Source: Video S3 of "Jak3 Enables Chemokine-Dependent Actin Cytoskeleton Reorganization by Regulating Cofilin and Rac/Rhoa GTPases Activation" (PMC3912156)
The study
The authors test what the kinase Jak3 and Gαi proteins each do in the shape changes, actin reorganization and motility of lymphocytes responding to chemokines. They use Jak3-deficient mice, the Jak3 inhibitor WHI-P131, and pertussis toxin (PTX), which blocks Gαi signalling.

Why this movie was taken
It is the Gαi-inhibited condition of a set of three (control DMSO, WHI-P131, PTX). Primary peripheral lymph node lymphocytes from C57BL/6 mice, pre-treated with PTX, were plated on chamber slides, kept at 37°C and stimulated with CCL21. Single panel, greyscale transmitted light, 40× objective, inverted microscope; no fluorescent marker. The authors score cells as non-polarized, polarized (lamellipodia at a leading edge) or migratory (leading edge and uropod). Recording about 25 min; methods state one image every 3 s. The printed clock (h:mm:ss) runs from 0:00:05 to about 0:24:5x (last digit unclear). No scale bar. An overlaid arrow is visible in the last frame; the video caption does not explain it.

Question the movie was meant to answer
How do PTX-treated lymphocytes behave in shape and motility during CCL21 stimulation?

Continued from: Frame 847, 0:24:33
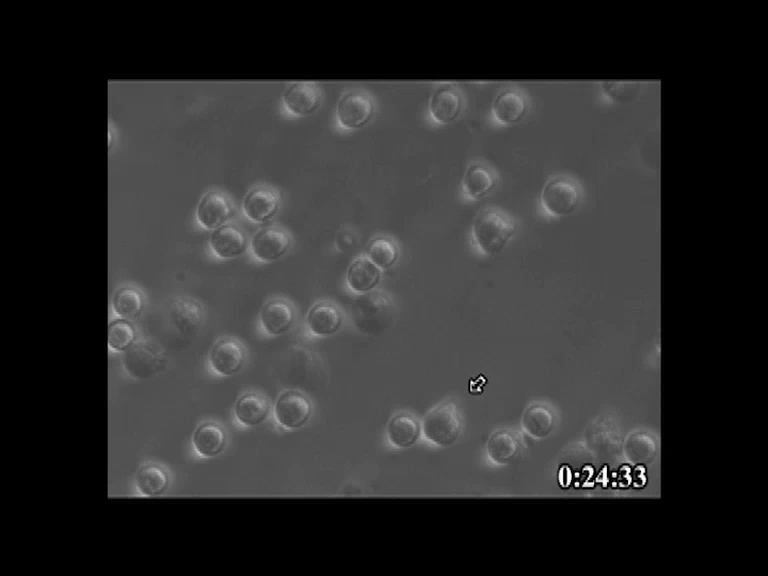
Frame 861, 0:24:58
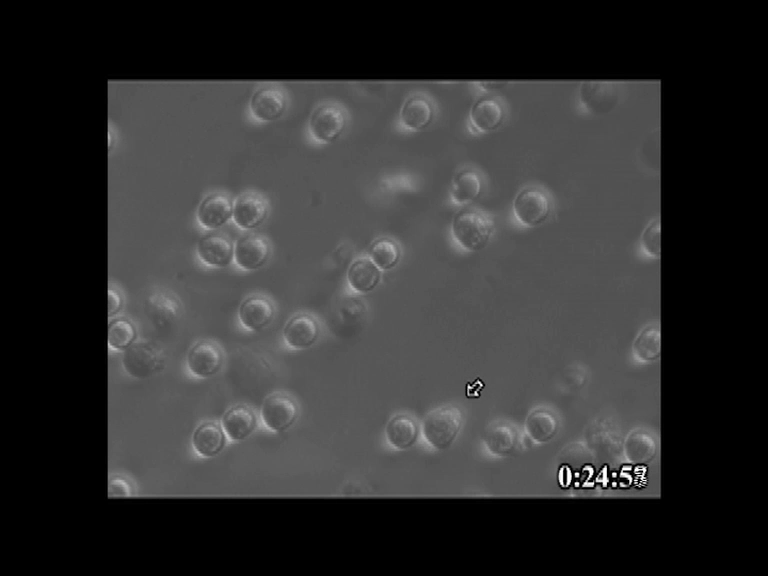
The arrow-marked lymphocyte ends the movie lodged, not migrating. It stays against its round held neighbour while free cells drift by up to about one diameter, and its narrow end blunts into a corner turned slightly away from that neighbour. This change makes the fixed irregularity I suggested earlier less likely, unless the cell rolled; weak Gαi-independent cortical activity, possibly via Jak3, or passive deformation remains possible. No lamellipodium-uropod pair forms.

The large angular cell stays irregular: small knobs on its upstream side change from image to image, and its outline alternates between blunt and pointed, while it drifts no faster than its round neighbours. This favours surface activity or blebbing over a stable front. At upper left, three cells shift around one held member into a compact square, and at lower left a drifting cell docks on a held one. A blurred body, probably a suspended cell, crosses five or more diameters in about eight seconds, so flow persists to the end.

PTX-treated lymphocytes thus show only scattered, nonproductive asymmetries. The study's control movie shows that such cells can respond: many become elongated or wedge-shaped there from about six minutes, which supports CCL21 needing Gαi for widespread, sustained polarity.

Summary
CCL21 acts through CCR7. In other lymphocyte preparations, Gαi signalling from CCR7 drives actin into a front lamellipodium, while myosin contracts a uropod. Pertussis toxin uncouples Gαi from the receptor. Here, the lymphocytes start round (0:00:05), and most stay round to the end (0:24:58). Their displacement is mainly passive: free cells drift on a shared course at a steady median of about 1.2-1.9 cell diameters per minute. A settling cell slows as it nears the slide (by 0:04:08), and ghost-like, probably dead bodies keep pace with intact cells (0:15:00, 0:18:53). Joint leaps of all free cells near 0:10:28 and 0:20:53 are probably recording gaps. Several attached cells hold their places throughout and act as sticky posts, capturing and releasing drifting neighbours, so clusters form and dissolve without evident chemotaxis. A few cells deform: a teardrop cell (0:03:02 to about 0:04:45), a spindle-shaped cell (0:03:02-0:07:15), an attached upper-left cell that reshapes repeatedly from about the first minute, the arrow-marked cell, ovoid at 0:22:00 and pear-shaped by 0:23:43, and a large angular cell near the end. None builds a sustained lamellipodium with a uropod or visibly crawls.

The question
PTX-treated lymphocytes remain overwhelmingly non-polarized and show no convincing migration over about 25 minutes with CCL21. The frames at 0:00:05, 0:04:08, 0:15:00, 0:22:00 and 0:24:58 show persistent roundness. The control movie shows the missing response: cells round at about one minute are joined by many elongated, wedge-shaped or tapered ones from about six minutes. Shape, not displacement, separates the two, because control cells also drift the same way, at a median of about 1.1-1.6 diameters per minute, so displacement should not be scored as motility in either. The arrow-marked cell (0:22:00-0:24:58) is the best late exception, but it moves no faster than the drift and ends lodged against a held cell. The contrast supports a Gαi requirement for widespread polarity, limited by one movie per condition and different cell density and focus. This movie does not test Jak3, and flow could hide weak crawling.

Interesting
1. A few cells become asymmetric without advancing. The upper-left cell does so repeatedly while attached and often with no neighbour touching it; it is oval by 0:01:18, heart-shaped between about 0:02:00 and 0:03:02, lobed near 0:09:00-0:10:00 and triangular at 0:15:45. This could be weak Gαi-independent cortical activity, incomplete toxin action, blebbing or passive rocking. Confidence is high for the shapes, low for the cause. Actin and myosin reporters without flow, with and without CCL21 or WHI-P131, plus a check of Gαi ADP-ribosylation, would separate these.

2. Six of the long-held cells followed stay essentially round for 25 minutes apart from contact, so adhesion does not suffice for polarity. The attachment could be integrin-based or nonspecific; human naive T cells adhere to ICAM-1 only weakly and intermittently, and mild flow does not stabilize this (PMC10562802). Confidence is high for retention, low for mechanism. Controlled flow with LFA-1 blockade, EDTA or an inert coating would test it.

3. Ghost-like bodies are more numerous at 0:22:00 than at 0:00:05. They could reflect death during recording or dead cells carried in; several enter with the drift from upstream, which favours the second for those. Confidence is moderate that they are dying or dead, low about their origin. Viability dye, annexin V and matched controls without toxin would help.

